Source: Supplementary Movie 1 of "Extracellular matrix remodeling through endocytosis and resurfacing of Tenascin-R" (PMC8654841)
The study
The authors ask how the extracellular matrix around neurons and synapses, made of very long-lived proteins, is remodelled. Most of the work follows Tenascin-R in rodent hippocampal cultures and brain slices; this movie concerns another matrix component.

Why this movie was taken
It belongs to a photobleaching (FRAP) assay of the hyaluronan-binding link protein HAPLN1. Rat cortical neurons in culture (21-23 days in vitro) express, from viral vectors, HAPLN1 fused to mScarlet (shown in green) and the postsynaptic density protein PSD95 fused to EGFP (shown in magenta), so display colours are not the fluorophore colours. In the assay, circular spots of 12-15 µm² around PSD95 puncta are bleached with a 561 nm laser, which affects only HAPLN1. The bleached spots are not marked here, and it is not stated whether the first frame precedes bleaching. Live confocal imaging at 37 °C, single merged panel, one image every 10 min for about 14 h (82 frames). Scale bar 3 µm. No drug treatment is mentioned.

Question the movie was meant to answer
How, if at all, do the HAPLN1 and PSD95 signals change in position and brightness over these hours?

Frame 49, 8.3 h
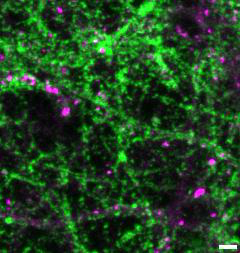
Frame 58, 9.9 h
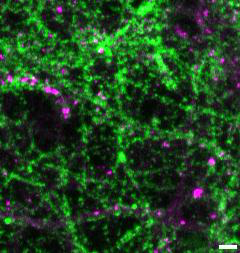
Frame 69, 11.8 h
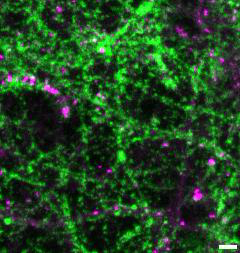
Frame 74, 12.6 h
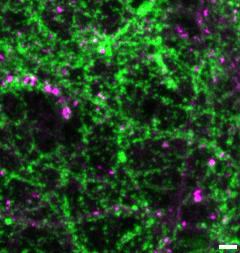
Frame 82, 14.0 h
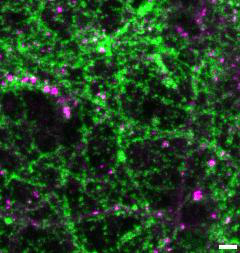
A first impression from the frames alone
HAPLN1 granules gather and shuttle on the same rim where the small PSD95 scaffold has settled. Seen: short HAPLN1 bars appear on the rim from about 10.7 h, one persists for more than an hour, and a compact granule lies about 1.5 µm from the scaffold at 12.8 h, over 3 µm at 13.1 h and beside it at 13.5 h. Earlier sightings on this rim at 6.2 and 6.6 h were brief. Known: crosslinked matrix should not move back and forth like this. Inference: HAPLN1-bearing vesicles may be visiting or pausing at a postsynaptic site, a possible route for local delivery or retrieval of link protein. Identity across frames 10 min apart is not proven.

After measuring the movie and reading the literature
Link-protein granules change place on one rim
At one site in one movie, bright granules of a supposedly stable matrix protein lingered for about two hours and then turned up at changing places along a thin cell rim, with no detectable preference for the nearby synaptic scaffold, a kind of organelle-like movement the authors had already noted in this movie.

HAPLN1 is a link protein that stabilises the hyaluronan matrix around neurons, so compact HAPLN1 spots that change place by micrometres within minutes deserve a check. The first reader saw such spots late in the movie on a thin rim beside a small PSD95 scaffold, and at this one site the pixels bear it out. The scaffold shifts about 2.8 µm at frames 29-33 and then stays. A HAPLN1 bar is then found in 11 of 12 frames from 63 to 74, always 3.0-3.7 µm from it. From frame 75 the brightest spot is at 1.5, 1.9, 3.5, 2.6, 0.9 and 0.5 µm, and at frame 81 a spot is again at 3.5 µm.

This is neither drift, which is below one pixel, nor jitter: 217 static puncta step by a median of 0.18 µm, these spots by up to 2.1 µm. It need not be one granule. Seven positions I selected fit a line to 0.07 µm, but the brightest spots taken without selection do not, with 0.38 µm residual, because they fall in two lanes. Two spots are present at frames 74 and 78. Off the rim, spots with a displaced successor number 5, within the 1-9 expected by chance, so I cannot claim a general moving population. A local focus change may contribute to the bar, since local structure changes more than the field.

The synaptic part of the interpretation is not supported. The lingering bar lies more than 3 µm away, and 4 of 20 positions fall within 1 µm of the scaffold against 39% by even placement, or 2 of 18 without selection. Successive frames are not independent, so this means no excess, not avoidance. Across the field, 14 of 66 separate sites (21%) lie within 1 µm of PSD95 against 6-23% by shifted positions; this leans towards PSD95 but stays inside chance, and a small excess is not excluded. "Gather" is true of the rim, not of the scaffold. The owner of the track is unknown: the magenta band is too close, and its signal under green spots too ambiguous.

The best reading, an inference, is transport of HAPLN1-bearing organelles with pauses. Vesicle identity, delivery and retrieval are untested. The authors already report organelle-like movement in this movie, and their figure tracks no granule. Mostly stationary puncta with some moving both ways are known for BDNF in dendrites. What is left is one measured example. Imaging every few seconds with surface-only and membrane markers would decide.

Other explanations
1. Granules in a separate axon or glial process crossing the rim (about 0.4, overlaps transport). For: two lanes about 1 µm apart at x≈201-203; lower-lane spots sit at y 228-230 against the magenta band peak at 226-228. Against: offset about 0.35 µm, near resolution. The magenta value under the granules cannot settle it, since bright green puncta elsewhere also carry a magenta excess of about 18 (1636 measured), from bleed-through, colour coding or true overlap.
2. Several unrelated granules appearing in turn, not one moving (about 0.3, overlaps transport). For: two spots at frames 74 and 78; the frame 81 spot is back in the upper lane. Against: similar brightness in frames 75-80.
3. Fixed matrix granules entering focus or local tissue movement (about 0.2 for the bar, 0.1 for the changing spot). For: local correlation to start falls to 0.86-0.91 against 0.96 in the field; the big PSD95 cluster looks divided; a bright HAPLN1 body appears at right. Against: nearby PSD95 puncta keep their brightness, and one focus shift would not show spots at alternating places.
4. Surface matrix fragment dragged by a moving process (about 0.15). Not excluded.
5. Noise, drift or display artefact (below 0.03): checks.
6. Capture at the postsynaptic site (about 0.08): close approach only at frames 79-80.

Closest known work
PMC8654841 (source, opened in passages): nearest. Same movie, already read as organelle transport of HAPLN1; left as new is only the measured single episode at one rim. Also reports TNR endocytosis and resurfacing near synapses.
PMC1180452 (opened): BDNF-GFP puncta in cortical dendrites mostly stationary or fluttering, a minority moving both ways at about 0.47 µm/s. Same kind of behaviour, other cargo, fast imaging.
PMC9845363 (opened): tPA vesicles in dendrites and axons, static and mobile, both directions; other cargo.
PMC5624785 (opened): GluA1 in rat cortical dendrites passes through recycling endosomes; mobile and stationary puncta; membrane cargo, not matrix.
PMC9008140 and PMC8957932 (opened): matrix-recycling reviews; no HAPLN1 vesicle tracking in the passages found.

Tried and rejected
Drift, noise and static jitter as cause: rejected. A single straight track: holds only for selected positions, 0.07 µm; unselected 0.38 µm. A general population of moving spots off the rim: 5 against 1-9 by chance, not shown; the detector is limited to dark background and 10-min sampling. Preference for the scaffold and for PSD95 across the field (195 events; 66 sites): no excess beyond chance, with a leaning and only a lenient positive control. Ownership from the magenta band: undecided. Focus as whole explanation: unlikely, not excluded for the bar. Literature searches: no HAPLN1 vesicle tracking found.

